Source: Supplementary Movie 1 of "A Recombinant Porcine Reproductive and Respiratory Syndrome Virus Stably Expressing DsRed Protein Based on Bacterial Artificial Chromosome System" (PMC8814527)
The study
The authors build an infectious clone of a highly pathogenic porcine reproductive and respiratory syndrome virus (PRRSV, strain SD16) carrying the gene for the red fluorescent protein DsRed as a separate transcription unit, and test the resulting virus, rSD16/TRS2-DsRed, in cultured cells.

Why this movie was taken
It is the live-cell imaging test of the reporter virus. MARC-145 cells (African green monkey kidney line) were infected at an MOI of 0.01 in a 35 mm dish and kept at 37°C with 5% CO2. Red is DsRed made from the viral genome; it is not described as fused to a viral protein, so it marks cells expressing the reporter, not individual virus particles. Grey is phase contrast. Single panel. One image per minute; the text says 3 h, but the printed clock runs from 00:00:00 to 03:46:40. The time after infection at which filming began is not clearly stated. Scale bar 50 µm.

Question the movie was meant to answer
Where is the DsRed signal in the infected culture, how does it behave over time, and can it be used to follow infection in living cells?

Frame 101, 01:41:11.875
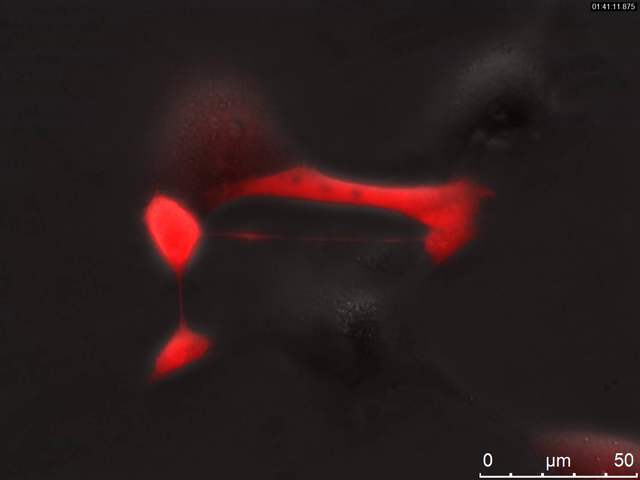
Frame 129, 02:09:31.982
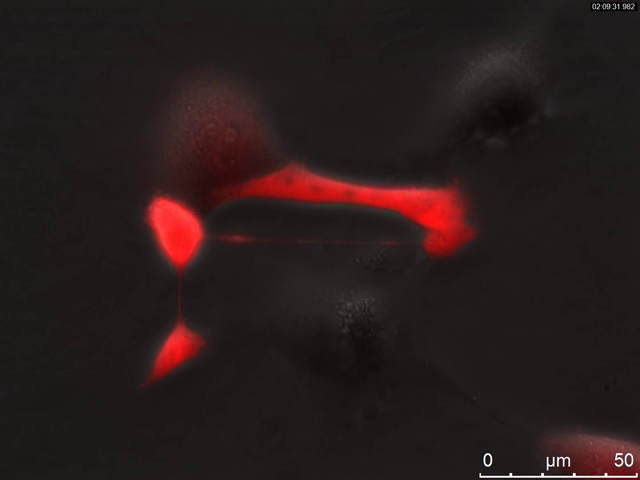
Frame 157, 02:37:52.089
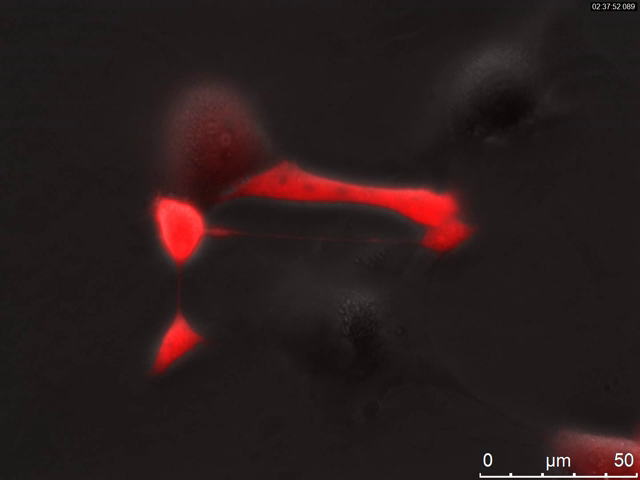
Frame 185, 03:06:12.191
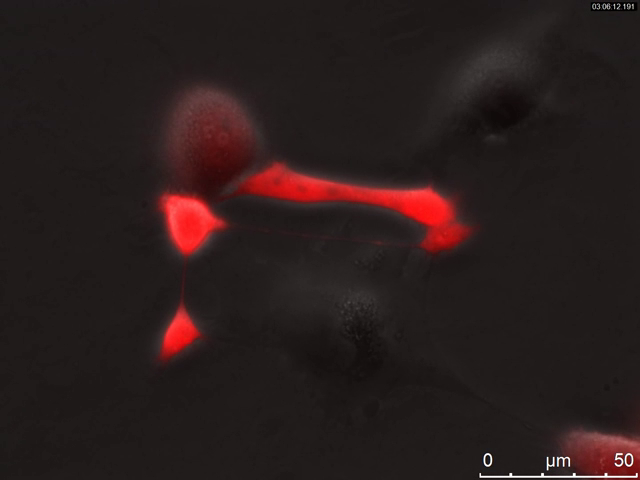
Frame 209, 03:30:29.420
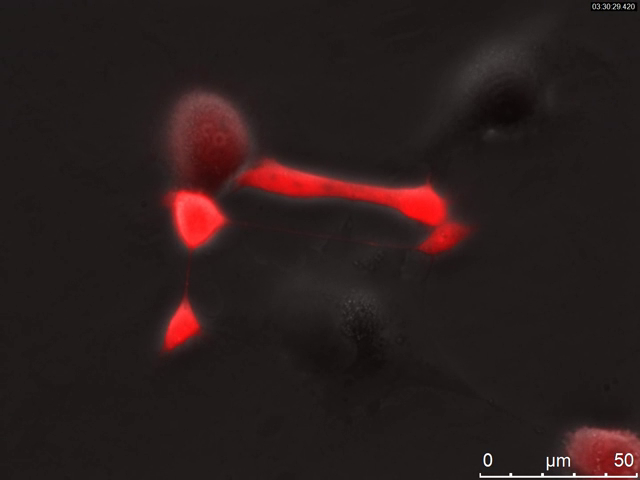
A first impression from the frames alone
Two widely separated beads in an intercellular thread move together, as if the whole thread carries a slow flow. The swelling is almost still for about two hours, then advances to the compact cell at about 0.2-0.3 µm/min while the second bead, 45-50 µm away, moves the same way. The thread between the cells shortens yet stays straight, so material must leave it, probably at the compact cell. The far bead also moves away from a nearly fixed anchor. Reeling-in at one end alone does not explain that unless the thread also stretches or the far lobe pays out membrane and cytoplasm. The speed is far below fast motor transport known from other cells. Inference: tension-driven membrane and cytoplasm flow, or slow actin flow, could move infected-cell cytoplasm between cells. DsRed does not show whether virus travels with it or whether the thread is open at both ends.

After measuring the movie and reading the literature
A thread between infected cells moves like a conveyor
In the one thin thread that could be tested between virus-infected cells, two bright lumps more than 45 micrometres apart, and fainter material between them, shifted roughly 7 to 10 micrometres towards one cell in about 40 minutes and then stopped, while the distance between the two end bodies did not change.

This is one thread in one movie, with one full advance; labels or perturbations that would test its cause do not exist here. A thin DsRed-filled thread joins a compact red cell to the lobe of an elongated red cell about 72 µm away. It carries a swelling near the compact cell, a smaller bead near the lobe, and faint texture between. The first reader proposed that the beads move together, as if the thread flows.

The pixels support the joint motion. After two hours of creep the swelling sets off at frame 117 (95% 113-120) and the far bead at 122 (120-124.5); both stop at about 156. Speeds are 0.25 and 0.20 µm/min. All five separate windows along the thread move the same way. The two bead windows are firm; the three middle ones are weak, and their tracker reads up to 1.9 µm where none exists. Drift is below 0.3 px. The movement is not rigid: the cell end starts earlier and runs faster, as if pulled from there.

The span between the bodies stays at 72.6 to 72.3 µm, so the thread does not shorten while it moves, contrary to the reader. The bead gap grows 6%, whereas the stretch between far bead and lobe grows from 10.8 to 18.2 µm. Pure stretch should dim that stretch by about 40%; its brightness per length falls only 4-12%, and lines beside the thread show no glow that could explain this. Material was therefore probably added from the lobe, though a softer, partly stretched end remains possible.

It is not steady delivery. At frame 156 the thread stops and its distal part slips back 1-3 µm. The swelling halts about 4.5 µm short of the cell and is later engulfed by the cell's advancing tip. A second distal advance follows at frames 203-225. A second thread has no lumps and cannot serve as a comparison.

The driver is untested. Both bodies begin to shrink near onset, but the compact cell goes on shrinking after the thread stops, which speaks against contraction alone. Published actin flow is 1-5 µm/min. DsRed marks cytoplasm, not virus, and both ends are red from the start, so neither cytoplasmic exchange nor viral passage is shown.

The source paper says only that DsRed can be transported along a nanotube; its four figures do not show the thread. Nearest is the shared-speed movement of HPV particles on filopodia; moving bulges and PRRSV nanotubes are also known. What remains new is slow translocation of a whole thread at constant span, seen once. A bleached stripe with membrane and actin labels would decide.

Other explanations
1. Drift, tilt or anchor motion: under 0.3 px drift against bead shifts of about 21-30 px; lobe edge +0.6 µm. Rejected (0.02).
2. Independent motor cargo: needs two cargoes and the texture between to move together and stop together by chance; unlikely (0.07), but there is only one event.
3. Reeling in at the compact cell with a thread fixed and stretched at the lobe: the earlier, faster start at the cell end and the slight dimming with the wide margin favour some of this. Against it as the whole cause: bead gap +6% while the last segment grows 60-70% without matching dimming. Still open if the last segment is softer (0.3).
4. Bulges or shape waves running along a still thread: DsRed alone cannot exclude it (0.15).
5. Actin flow along the thread as driver (a form of the main reading): published speeds 1-5 µm/min, 5-20 times faster. Untested (0.25).
6. Post-division bridge, retraction fibre or torn process rather than a nanotube: formation is not filmed; identity open. This does not change the motion.

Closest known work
Nearest: PMC2518865 (opened): HPV-16 particles in directed motion on one filopodium or retraction fibre share the same speed, at the rate of actin retrograde flow, 2.2 ± 0.8 µm/min. Same: shared slow conveyor along a thin process towards a cell. Left as new: lumps of cytoplasmic reporter in a thread spanning two bodies, about ten-fold slower, with constant span and a lengthening far segment.
PMC6997949 (opened): review of bulges moving along thin intercellular processes, including saltatory back-and-forth motion; no joint motion of distant bulges in the passages read.
PMC10904554 (opened): review citing Guo et al. 2016 on PRRSV nanotubes with F-actin and myosin IIA carrying viral proteins and RNA, with MARC-145 among the cells listed. Guo et al. itself was not opened and could contain related movies.
PMC2777510 (opened): retroviral filopodial bridges and retrograde flow, review.
PMC11011538 (opened): mitochondria in B-lymphoma nanotubes, 28 nm/s (about 1.7 µm/min).
PMC7018976 (opened): static theory of beaded nanotubes; role of flow left open.
PMC13578904 (opened): actin contraction in tubes pulled from axons; fastest at the tip, near zero at the base, unlike here.
PMC11584850 (opened): LCMV intercellular connections; no flow in the passages read.
Searches covered open PubMed Central abstracts and titles only.

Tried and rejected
Field drift and anchor motion as the cause (far too small). Thread shortening as the cause (span constant until about frame 156). A first straight-line ridge fit mistracked the swelling; replaced by per-column maxima. Compact-cell edge by connected components failed in many frames and was redone in a crop. The seven windows of a check overlap, so they are not independent; replaced by five separate windows with synthetic controls. 'Summed DsRed doubles' was withdrawn as inflated; about +40-55% remains. Lobe-glow leakage tested on parallel lines and not found. Second thread tried as a comparison: no trackable lumps. Contraction as sole driver: the timing of onset fits, that of the stop does not. Bleaching or focus as gauge: mid-thread signal falls mainly before the advance, so early thinning cannot be judged. After about frame 175 the swelling merges with the cell.

